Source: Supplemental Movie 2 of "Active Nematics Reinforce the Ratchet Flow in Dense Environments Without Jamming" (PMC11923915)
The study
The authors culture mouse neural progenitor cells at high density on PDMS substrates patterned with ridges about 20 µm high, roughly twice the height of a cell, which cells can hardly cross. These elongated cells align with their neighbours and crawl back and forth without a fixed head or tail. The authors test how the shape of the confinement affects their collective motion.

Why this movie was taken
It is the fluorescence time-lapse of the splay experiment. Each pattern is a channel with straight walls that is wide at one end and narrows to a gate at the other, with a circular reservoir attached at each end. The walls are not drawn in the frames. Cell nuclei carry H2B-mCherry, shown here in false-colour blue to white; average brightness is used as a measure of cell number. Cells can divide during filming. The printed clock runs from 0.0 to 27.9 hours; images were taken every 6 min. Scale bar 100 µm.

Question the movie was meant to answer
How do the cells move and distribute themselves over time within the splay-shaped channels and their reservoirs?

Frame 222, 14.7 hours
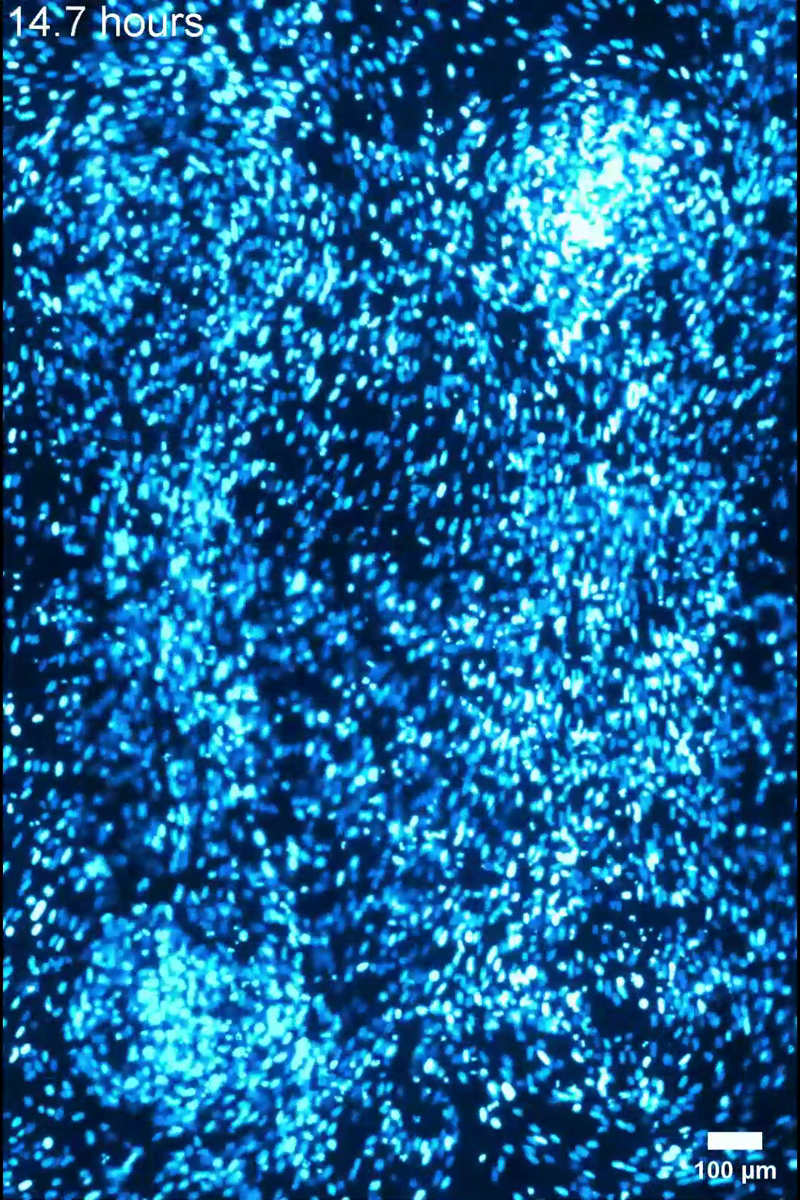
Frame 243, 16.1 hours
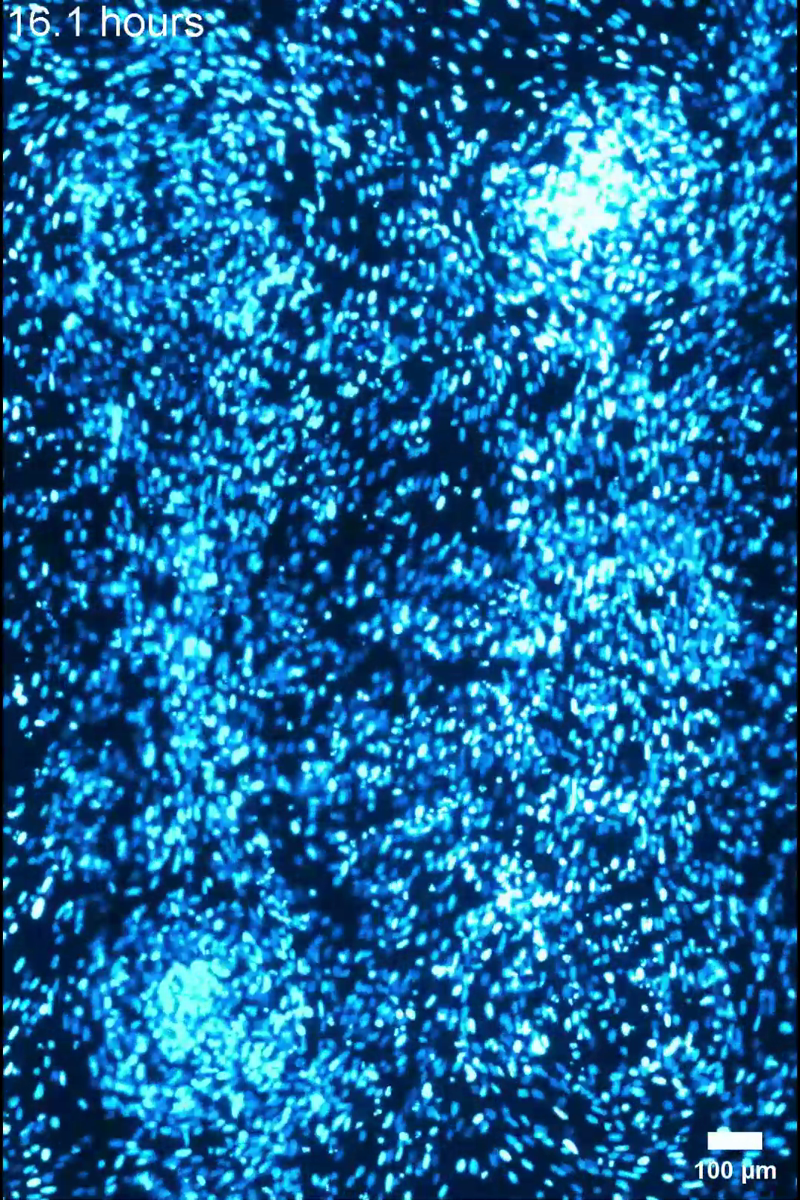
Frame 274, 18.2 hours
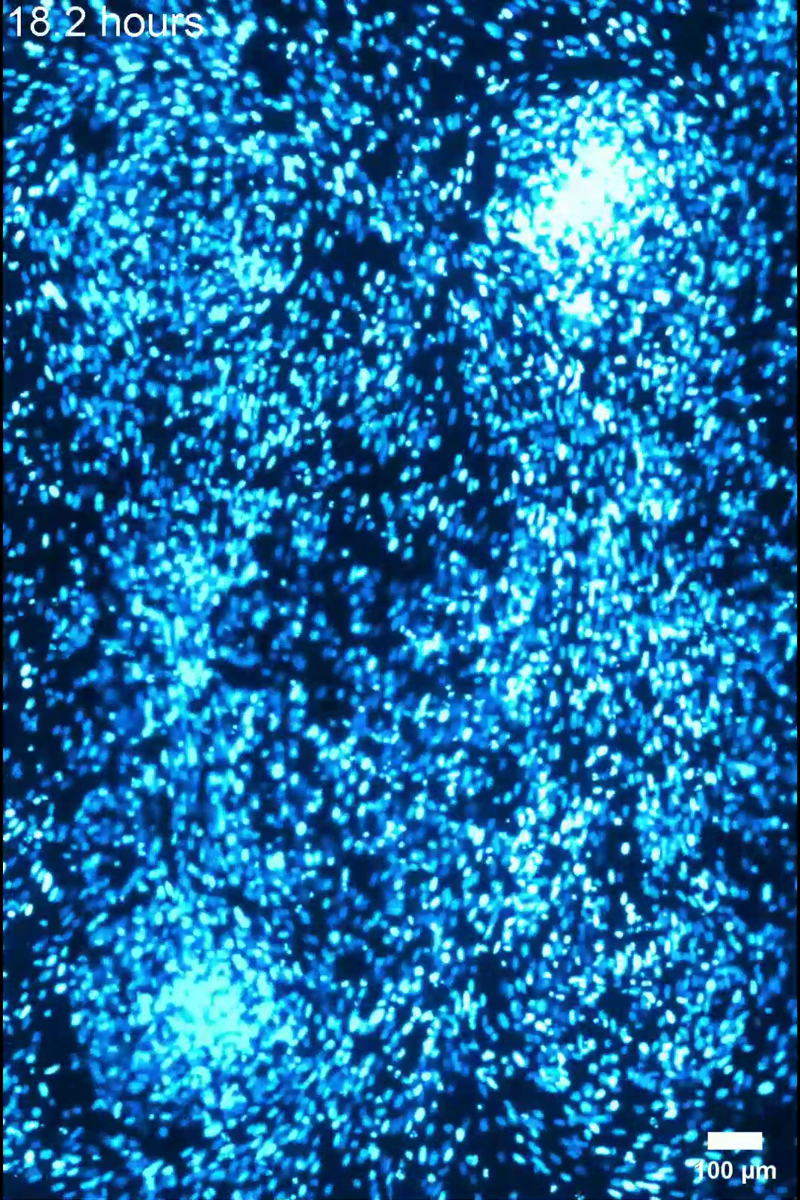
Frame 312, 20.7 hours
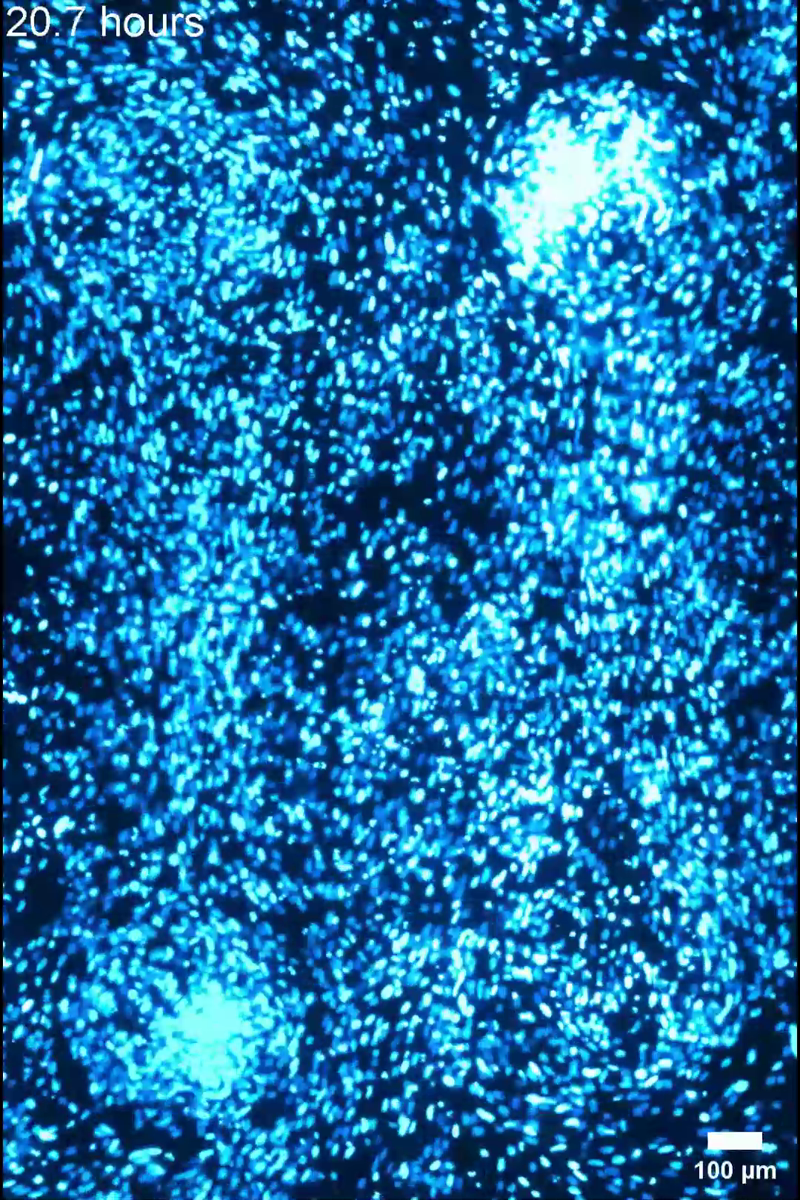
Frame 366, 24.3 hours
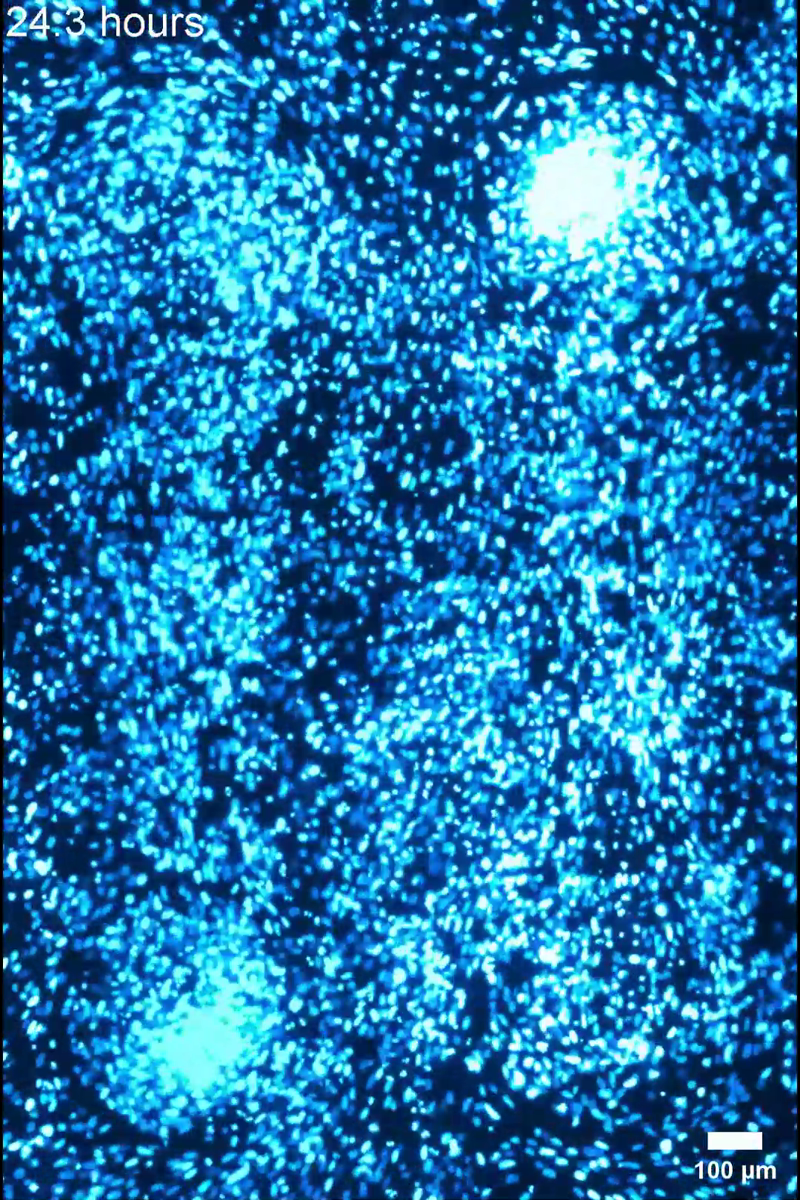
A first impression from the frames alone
Both patterns seem to switch from transport to lasting aggregation at about 15 to 16 h. Seen in frames: before about 14 h the dense patches in the neighbouring narrow-end reservoir form and dissolve within an hour or two. From about 15 to 16 h each narrow-end reservoir holds a core that never disperses again, although the two started with different excess densities (about 1.6 and 1.25 times the wide end). From the earlier measurements: the channel drift toward the gates fades and sustained inflow at the neighbouring gate ends at about the same time. Inference: one shared change may stop transport and start clumping, for example a density threshold, stronger cell-cell adhesion with time in culture, or loss of nematic order. The mound would then be a second process that starts after the splay-driven one. The first reservoir was already dense and hazy from about 11 h, so the synchrony is only approximate.

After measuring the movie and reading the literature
Lasting clumps form behind two narrow gates
In this one movie both reservoirs behind narrow gates (2 of 2), but neither of the two behind wide gates to the same degree, gained clumps of neural progenitor cells that stopped dispersing; whether a shared change or growing crowding caused it cannot be decided here.

The first reader saw both narrow-end reservoirs pass from fleeting to lasting clumps at about 15 to 16 hours, as transport toward the gates faded, and proposed one shared switch. The clumps and the fading are real. The cause cannot be settled from this movie, and I have narrowed my own first explanation after it failed a control.

What is seen. Walls show as dark lines in time averages. The signal is clipped, so I relied on rank tests: does the densest fifth of a reservoir stay in place two hours later? By the end it does in 2 of 2 narrow-end reservoirs (overlap 0.83 and 0.81), against 0.36 to 0.50 in two wide-end reservoirs and two open circles. Early clumps in the lower-left reservoir last an hour at most.

Timing depends on the criterion. Loose ones separate the two reservoirs by about five to six and a half hours. Strict ones put them at 13.3 to 14.2 and 14.9 to 15.6 hours, close to the reader's estimate. The upper-right rise is gradual and the lower-left one step-like, so a switch is seen in one of two.

Drift falls in both channels, best fitted at 16 to 17 hours but only slightly better than a straight decline. Dense cores were permanent before that best-fit time in both patterns, so clumping as a second process after transport is not supported. Nematic order fades without a break.

What is untested is the cause. Within the two narrow ends, crowding predicts persistence slightly better than time, and the reservoirs agree at matched intensity. But the two variables rise together, intensity predicts nothing inside the wide ends, and a clock acting only in narrow ends fits too. A change across the whole field at 15 hours is unlikely, because neither wide ends nor open areas switch. Gradual accumulation in nearly closed reservoirs is my best guess, at about 45%. Adhesion, division and true mounding in depth were not measured.

The paper shows the cores (Fig 2B) and a gradual flow decay over 12 patterns (Fig 2D), and blames phototoxicity for falling motility. It does not analyse clump lifetime. Figs S2 and S10, opened now, show channel order only. Progenitor mounds are already known, according to PMC10019763. No other movie repeats the splay experiment.

The deciding test is unsaturated, depth-resolved imaging of many reservoirs seeded at several densities, with clump lifetime scored against local cell count and against time separately.

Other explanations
1. A shared change at about 13-16 h acting only in narrow ends (about 30%). FOR: strict overlap onsets 13.3-14.2 h (NR) and 14.9-15.6 h (NL), and drift falling at about 16-17 h in 2 of 2 channels. AGAINST: NR rises gradually; looser criteria separate onsets by 4.9-6.5 h; N is two.

2. A shared change across the whole field, such as adhesion or phototoxicity (about 10%). FOR: the paper reports falling motility (Fig S5B). AGAINST: 0 of 2 wide ends and 0 of 2 open areas switch at 15 h. It may still explain the drift decline.

3. Global slowing or loss of nematic order (about 10%). FOR: order falls, persistence rises a little late everywhere. AGAINST: order has no break at 15 h; steps fall only from about 3.2 to 2.8 px per interval. Step length is weak evidence: the random-link mean is 4.5 px and core nuclei merge.

4. Clipping makes cores look permanent (about 5%). FOR: flat plateaus. AGAINST: overlap rises before full clipping.

On sequence: clumping strictly after transport ends is not supported in either pattern. NR's 0.8 core (9.2 h) and NL's (14.1 h) both precede the best-fit drift fall at 16-17 h; for NR under strict overlap (14.2 h) and the 14-18 h drift range this is not resolved.

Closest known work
Nearest paper opened: PMC11923915 (the source). Same: late narrow-end cores and decaying flow. What is left as new: patch persistence through time, in two narrow ends against two wide ends and two open circles.

PMC10019763 (opened): myoblast accumulation at stationary +1/2 defects peaks just before 3D structures form. It states that neural progenitor cells form aggregates and mounds, citing Kawaguchi, Kageyama and Sano 2017 (Nature), which I could not open. Same: accumulation before 3D build-up. Differs: cell type, defect-based and matrix-dependent mechanism, no splay reservoirs.

PMC11754464 (opened): Myxococcus layer and droplet formation; cites progenitor accumulation at defects. Differs: bacteria.

Eight searches found no open paper measuring patch lifetime in progenitor reservoirs; the search covers titles and abstracts only.

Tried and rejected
Repeated frames, jitter and wall drift: measured and corrected. Raw brightness: rejected for clipping. A general crowding rule: withdrawn after the within-region test failed in wide ends and open areas. Clipping as the whole cause of synchrony: withdrawn, because rank overlap at strict thresholds is also nearly synchronous. Gate-half drift in 2 h bins: too noisy. Six-minute texture correlation and step length: no break at 15 h but insensitive in cores. Counting nuclei in cores: not attempted, they merge. A small ripple in left-reservoir intensity is unexplained.

